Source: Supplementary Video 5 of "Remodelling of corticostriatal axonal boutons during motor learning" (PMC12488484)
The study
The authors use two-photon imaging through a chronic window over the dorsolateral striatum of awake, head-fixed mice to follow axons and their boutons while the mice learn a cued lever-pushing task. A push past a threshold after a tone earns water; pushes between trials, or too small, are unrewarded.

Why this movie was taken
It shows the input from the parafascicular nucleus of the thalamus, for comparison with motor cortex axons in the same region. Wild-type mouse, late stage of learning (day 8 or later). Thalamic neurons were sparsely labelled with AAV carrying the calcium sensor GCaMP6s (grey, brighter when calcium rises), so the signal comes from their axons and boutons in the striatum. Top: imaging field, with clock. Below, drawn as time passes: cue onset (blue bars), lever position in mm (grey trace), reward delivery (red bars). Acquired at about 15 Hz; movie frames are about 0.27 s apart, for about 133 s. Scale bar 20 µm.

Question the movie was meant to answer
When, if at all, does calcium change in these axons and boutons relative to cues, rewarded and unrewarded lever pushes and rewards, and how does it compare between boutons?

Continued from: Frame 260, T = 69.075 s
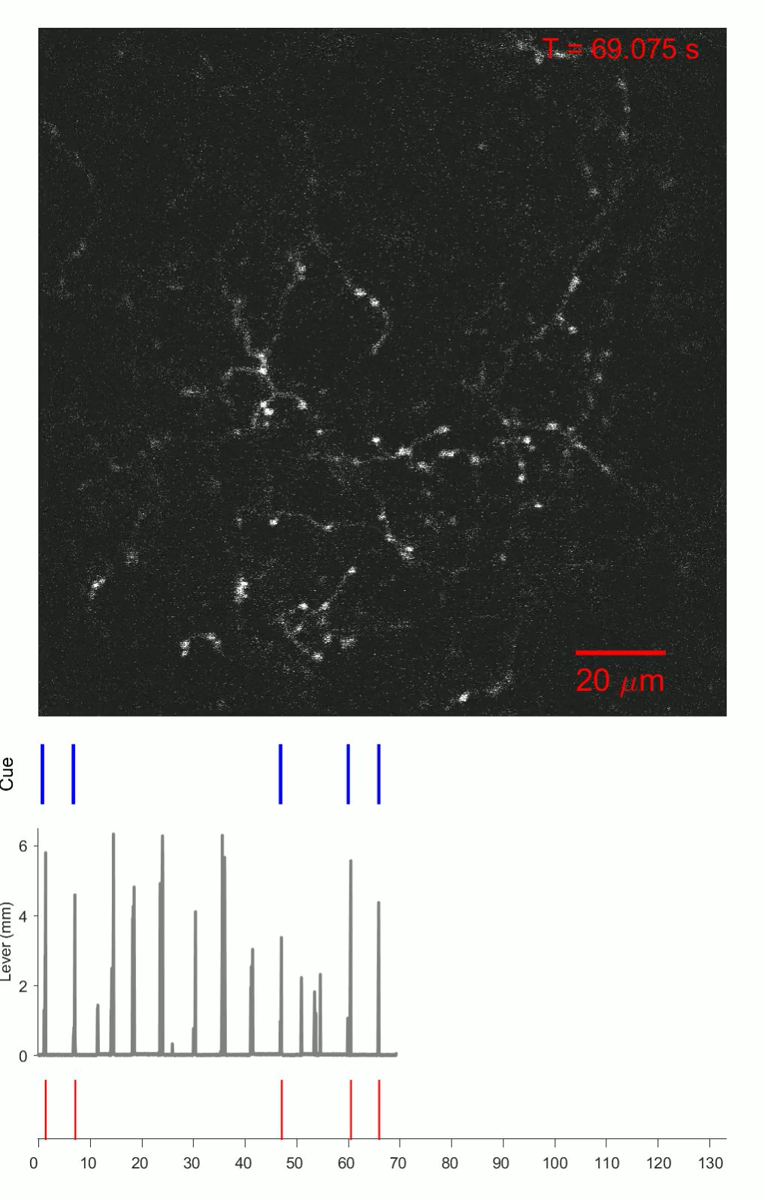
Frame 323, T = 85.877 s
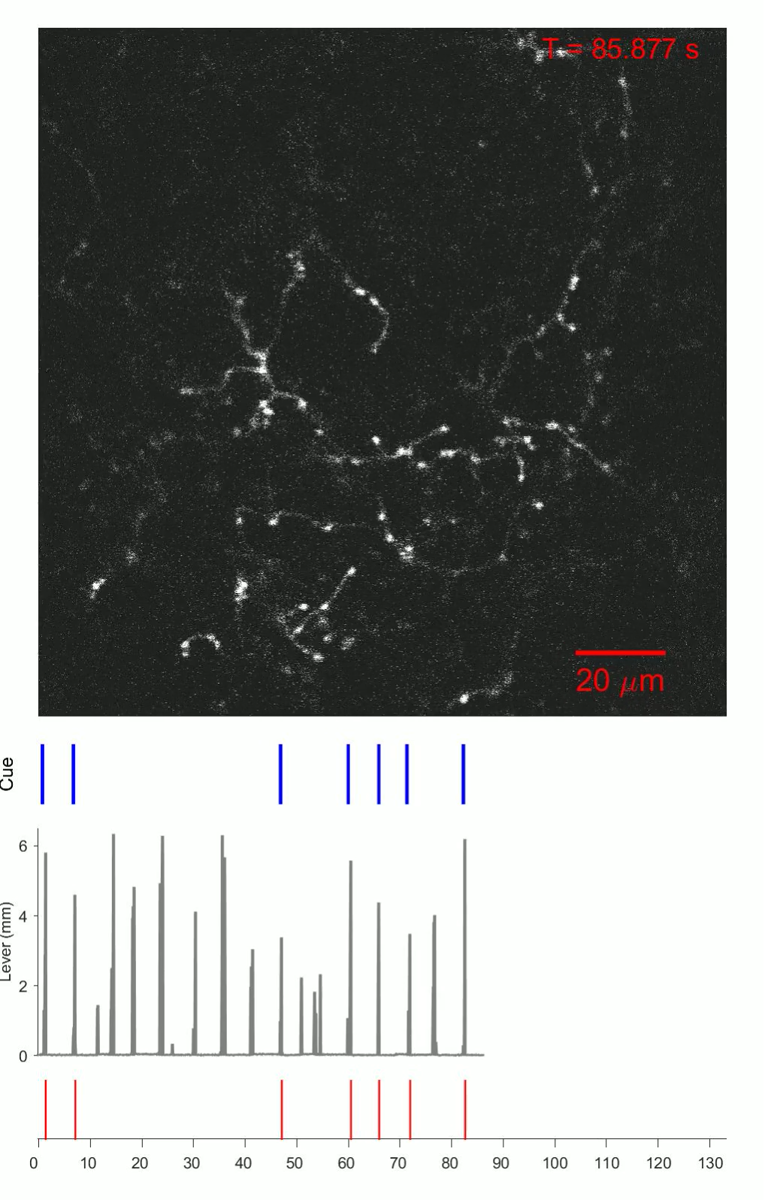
Parafascicular axons respond strongly to the sixth and seventh rewarded pushes, and between them fire without cue or reward. Calcium is still falling from the fifth response as the sixth reward arrives at about 71.7 s; it jumps by 72.3 s and peaks at 73.1 s, as high as most rewarded responses. It then decays without a later wave, as after the third reward, so this response is brief rather than weak.

The uncued 4 mm push near 76.5 s is the key contrast. About 0.8 s after it, boutons rise modestly at 77.3 s; a second, larger climb across the arbor begins at 78.4 s and peaks near 78.9 s at about two thirds of a rewarded response, with linking axon visible. Calcium is fading by 80.3 s. As near 25 s, neither cue nor water was needed, and the main climb lags the push by nearly 2 s, far longer than sensor delay.

The seventh reward, near 82.4 s, brings bright boutons by 83.2 s and a second, larger volley at 85.6 to 85.9 s, more than 3 s later. That volley also fills a curved thin axon joining distant boutons, so some of these sites probably share one axon's spikes while differing in gain.

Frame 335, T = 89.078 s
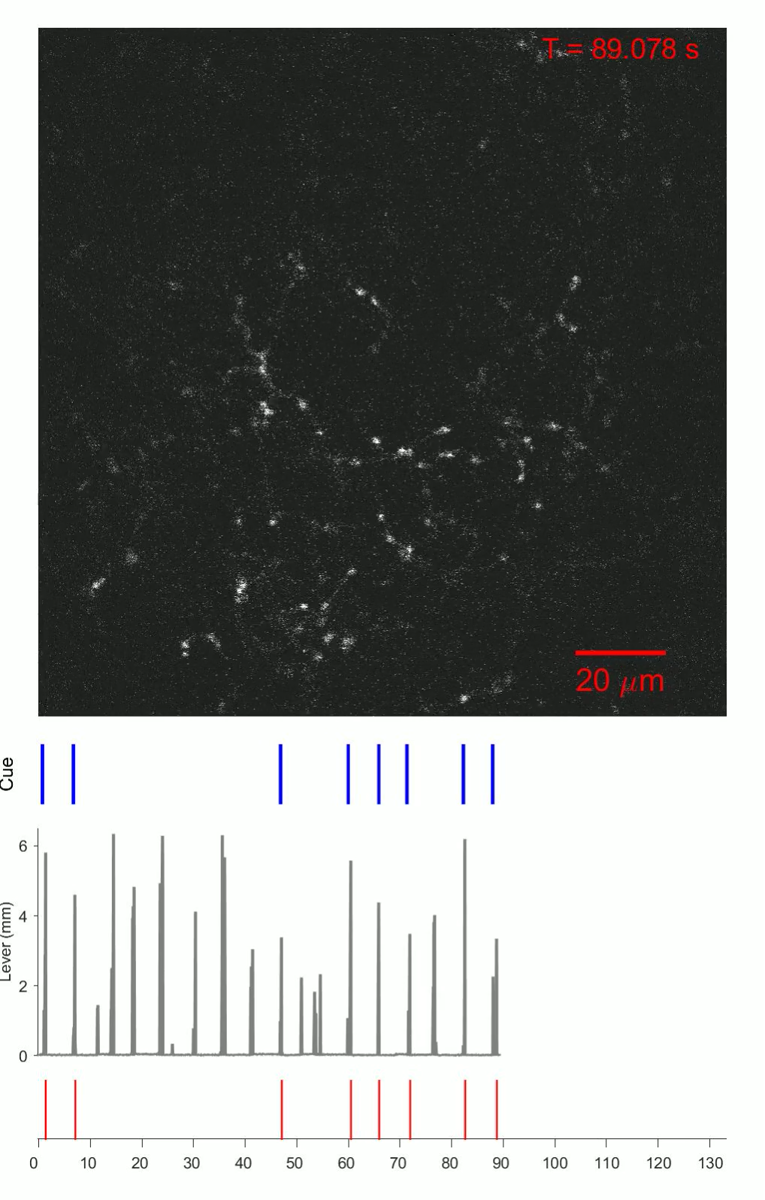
The parafascicular axons finish the seventh response, then fire again around the eighth reward. Calcium falls steadily across boutons and linking axon from 85.9 s to 88.5 s, fading as GCaMP6s does once spiking slackens or stops. Strong firing therefore probably lasted until about 3 s after the seventh reward, rather than the signal simply lingering from an early burst.

The new cue comes near 88 s with a small push of about 2.2 mm, and calcium is still low at 88.5 s, as the larger 3.3 mm push and reward are being marked. By 89.1 s boutons across the arbor have brightened together. Cue and initial movement thus evoke no strong immediate response; the rise fits firing from around the successful push or reward, though sensor lag could hide slightly earlier spikes.

The axon shafts rise in the same frame but remain faint, because their calcium signal is less than half that of the boutons. Calcium entry is probably concentrated at release sites, while a spike passing along the shaft admits less.

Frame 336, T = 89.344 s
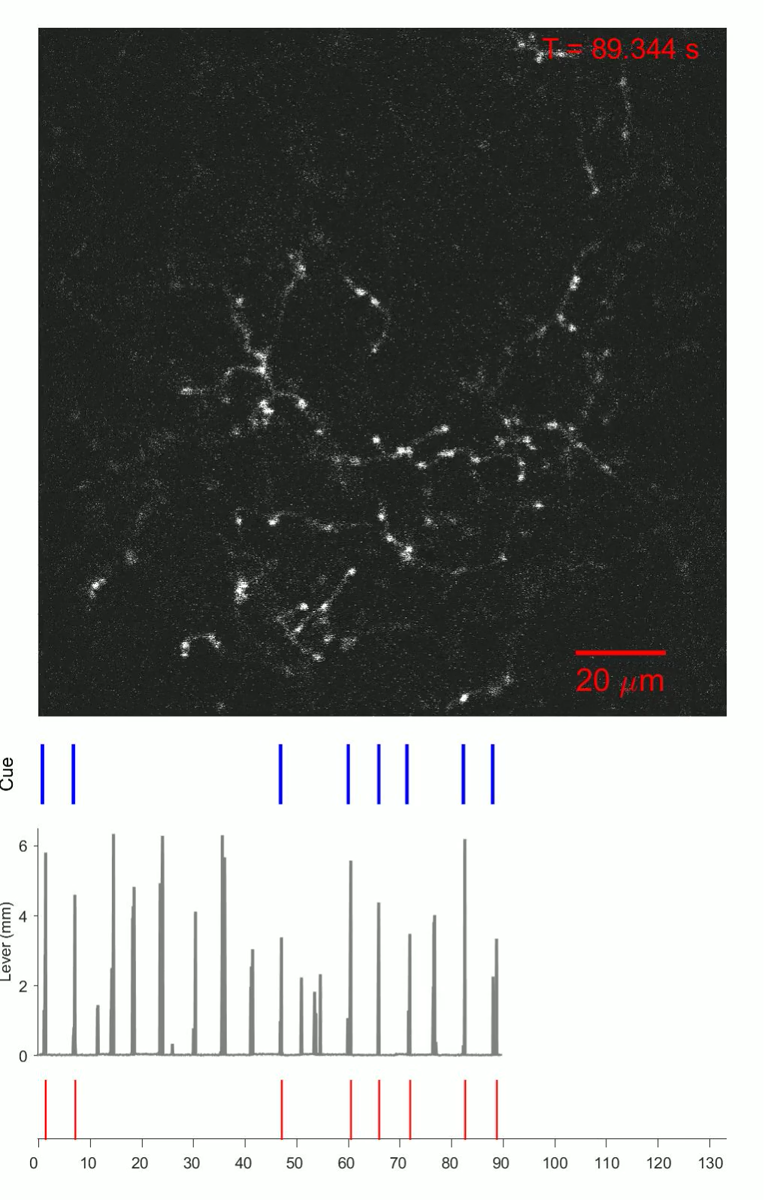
The parafascicular axons are still loading with calcium, so spiking has probably continued past the first volley of the eighth response, now less than a second after reward with the lever at rest. In one frame interval, boutons that were already raised become much brighter. The shafts and branch points between them fill in, and previously faint branches at the field's edge appear. Sensor lag could account for part of this climb.

Shaft signal keeps pace with bouton signal as both climb; shafts become plain now only because their smaller calcium rise has cleared the noise. One spike train therefore probably reaches boutons and shafts together, with less calcium entering per spike along the shaft.

The persistent pair in the lower cluster stays out: one member dims slightly and the other holds level. The same dimming has followed each earlier reward, but not the strong uncued events near 25 and 78 s. Silencing of that bouton is possible, but a small focal shift while the mouse drinks explains it better, and would also sharpen some of the edge branches now appearing.

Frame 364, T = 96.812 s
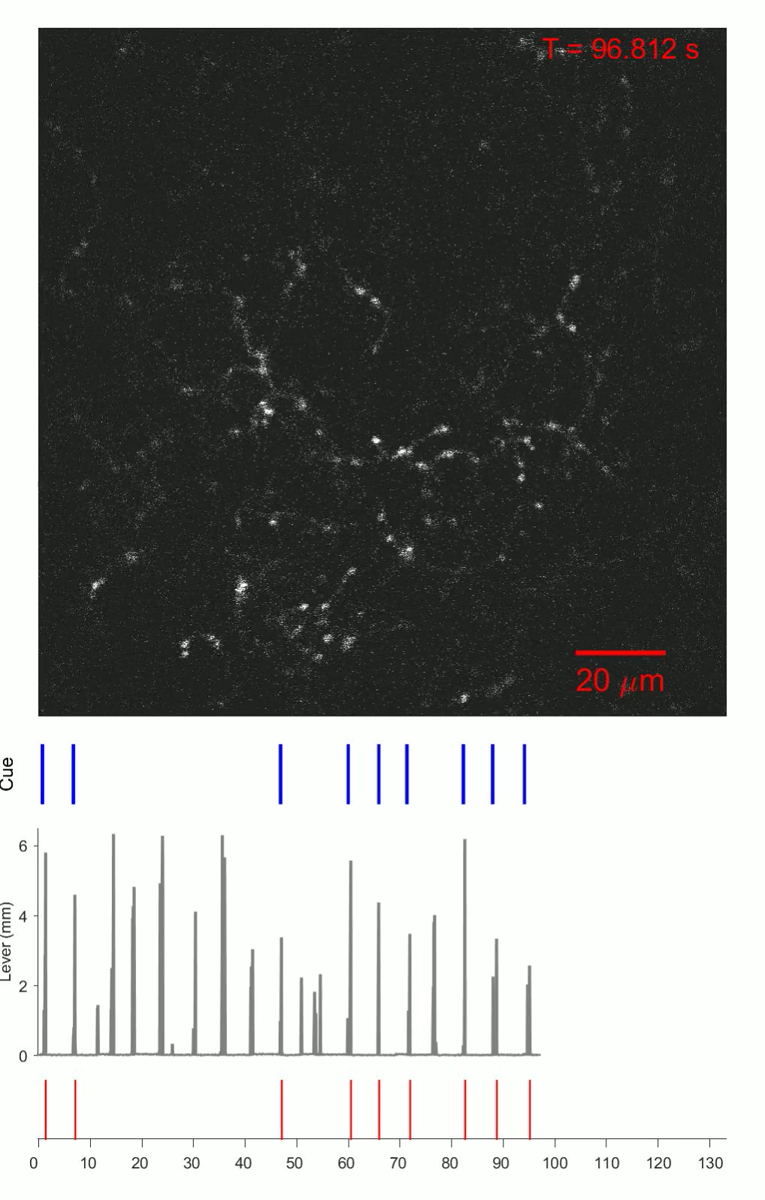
The parafascicular axons sustain their eighth response, then begin a ninth. Calcium peaks at 89.6 s, sags slightly at 90.4 s and climbs again, staying high through 91.7 s, about 3 s after reward, although the lever is at rest. GCaMP6s would have faded visibly after one early volley, so spiking was probably renewed, perhaps during drinking. Calcium is falling by 93.1 s and low at 94.4 s.

The next cue separates events better. At 95.5 s, more than a second after it and about half a second after a 2.6 mm rewarded push, boutons are scarcely brighter than at 94.4 s, so neither cue nor push start drove strong firing. A modest first volley appears across the arbor at 95.7 s, about 0.8 s after reward, and subsides by 96.5 s. At 96.8 s boutons are rising together a second time, so the ninth response is building in separate volleys after the smallest rewarded push so far.

During the first volley, distant branches were unusually clear while one of the persistent pair dimmed; now that pattern has relaxed. This again fits a brief focal shift after reward better than a separately active axon.

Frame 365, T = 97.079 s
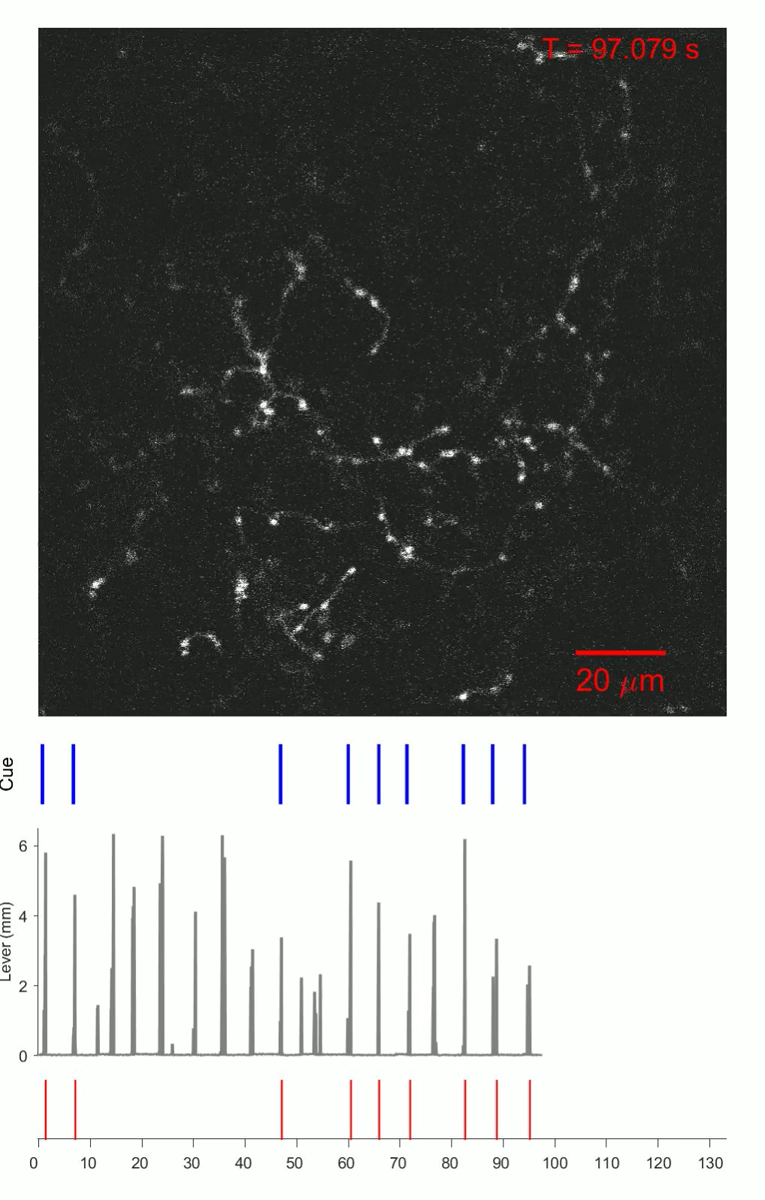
The parafascicular axons are now in the main volley of the ninth response. Within one frame interval, boutons across much of the arbor brighten and the shafts and branch points between them fill in, including a thin curved axon below the central boutons and branches near the field's edge. Calcium already exceeds the first volley near 95.7 s and matches most earlier rewarded responses, although this was the smallest rewarded push.

Calcium is climbing about 2 s after reward, with the lever at rest. Sensor lag is too short for spikes at the push alone to explain this, so firing intensified well afterward. Drinking or licking could drive it, but neither is recorded.

One member of the persistent pair dims again while neighbouring axon sharpens, as in the eighth response. A small focal shift, perhaps from licking, probably causes both and may slightly exaggerate the rise. Brightening of nearly all branches together still favours real, shared spiking.

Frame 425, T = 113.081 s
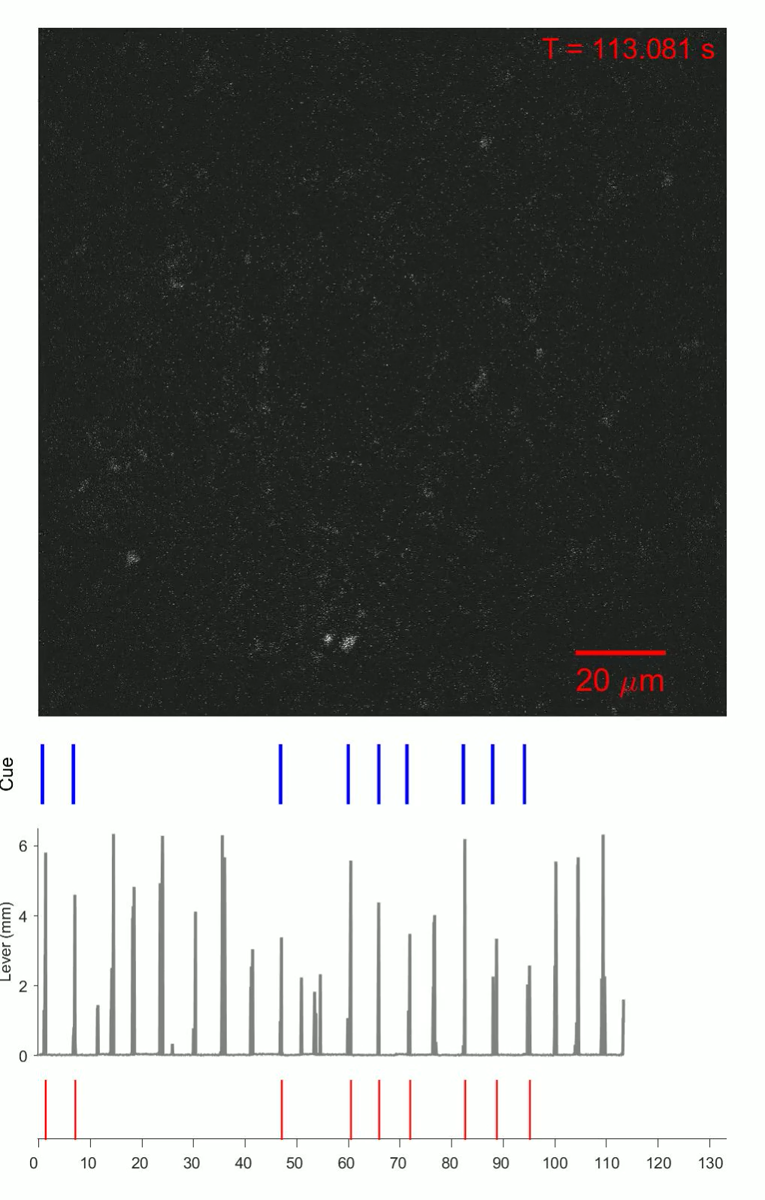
The parafascicular axons sustain their ninth response, then answer three large uncued pushes only weakly or not at all. Calcium stays high until about 98.4 s, more than 3 s after reward, then falls. Around the 5.5 mm push at 100 s the decay pauses until 100.8 s, with a small hump, so a few further spikes probably accompanied it; by 102.4 s calcium is much lower.

The next pushes are cleaner tests. Around the 5.7 mm push near 104.5 s, boutons rise together by about a tenth of a rewarded response, peaking at 105.1 s. After the 6.3 mm push near 109.3 s the rise is barely detectable, and the arbor is at baseline by 111 s. It remains dark at 113.1 s as another push begins. All exceed the 2.6 mm rewarded push, so movement size does not set the strength of firing.

The persistent pair is still bright. One member was dimmer early in the ninth response and has recovered, while the other barely changed, as expected if a small focal shift accompanied drinking and then relaxed.

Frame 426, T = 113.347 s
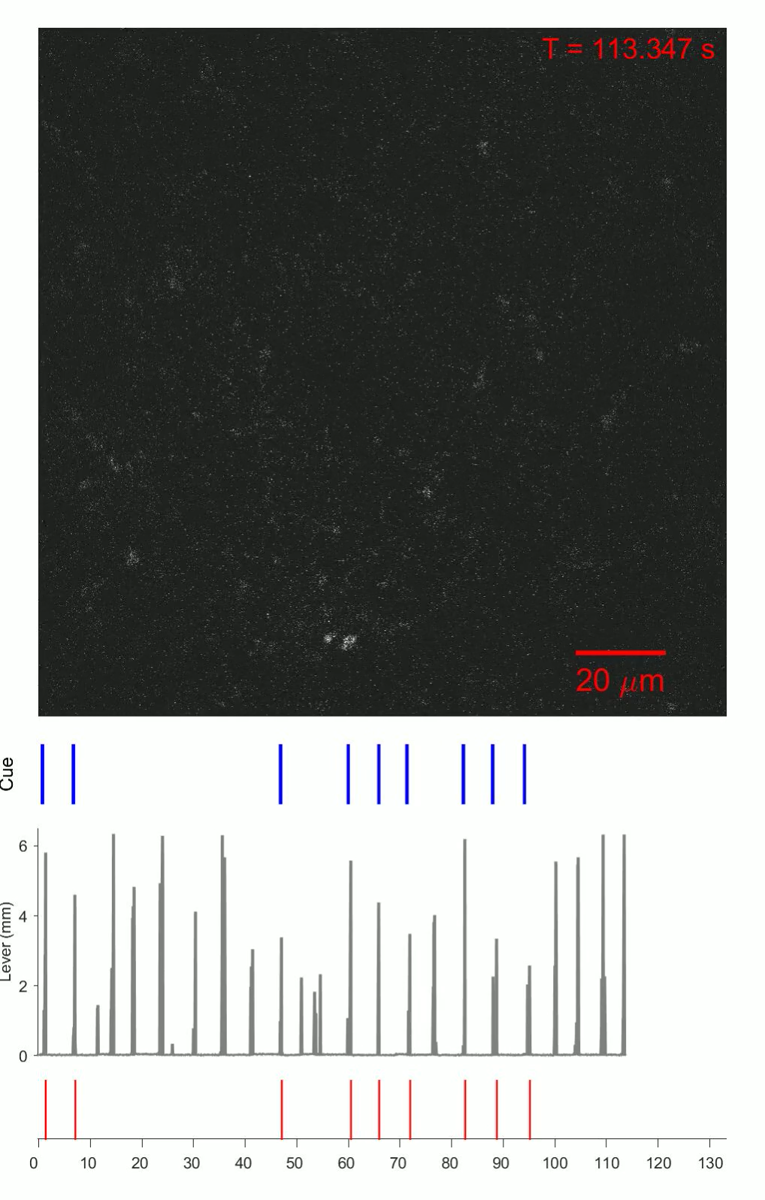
The parafascicular axons stay quiet while the mouse makes another full-sized push with no cue or reward. The lever has reached about 6.3 mm and is already back near rest. Across that stroke, boutons remain near baseline and no linking shafts emerge; the slight differences among faint boutons are within noise, and the persistent pair is essentially unchanged.

As with the 6.3 mm push near 35 s, a strong burst leading the movement should probably be visible by now, so these axons again show no sign of strong preparatory drive. Spikes from the last 100 to 200 ms could still be hidden by sensor lag, and a delayed event like the uncued ones near 25 and 78 s remains possible. Several pushes peak at this same value, probably the end of the lever's travel, so equal displacement need not mean equal force or effort.

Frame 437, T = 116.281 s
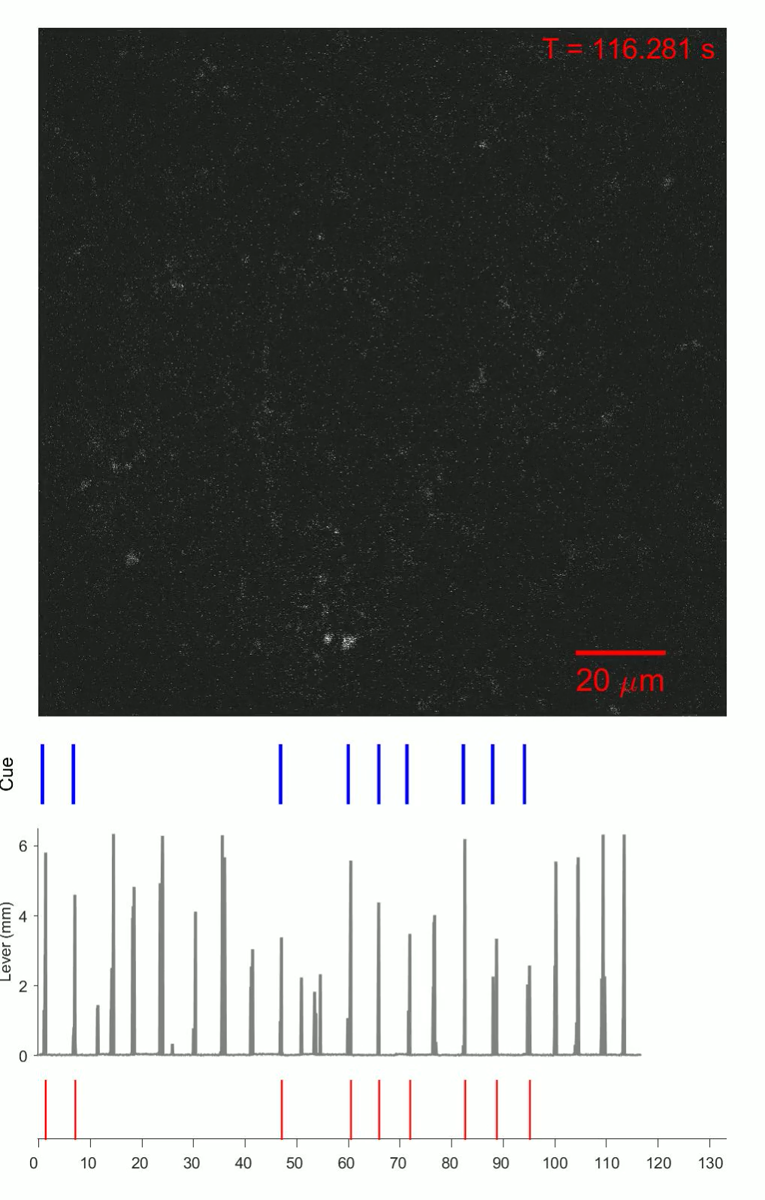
The parafascicular axons stay quiet for about 3 s after the full-sized uncued push, which settles the delayed response I had left open. The sampling is dense this time, with views about every half second or less. Boutons stay within about 2% of a rewarded response above baseline, no shafts or branch points emerge, and the lever stays at rest with no cue or reward.

The ninth response began within about 0.8 s of reward, and the uncued events near 25 and 78 s began about one and two seconds after their pushes, so any such recruitment should have appeared here. A few isolated spikes could still be missed at this noise level. This is the best-sampled evidence so far that a large push, and any sensory feedback from it, does not by itself drive strong firing in these axons. What differs on rewarded trials is probably the water, the licking or the arousal around it, though the cue's context could contribute.

The persistent pair remains bright while the rest of the arbor is silent, consistent with high resting signal.

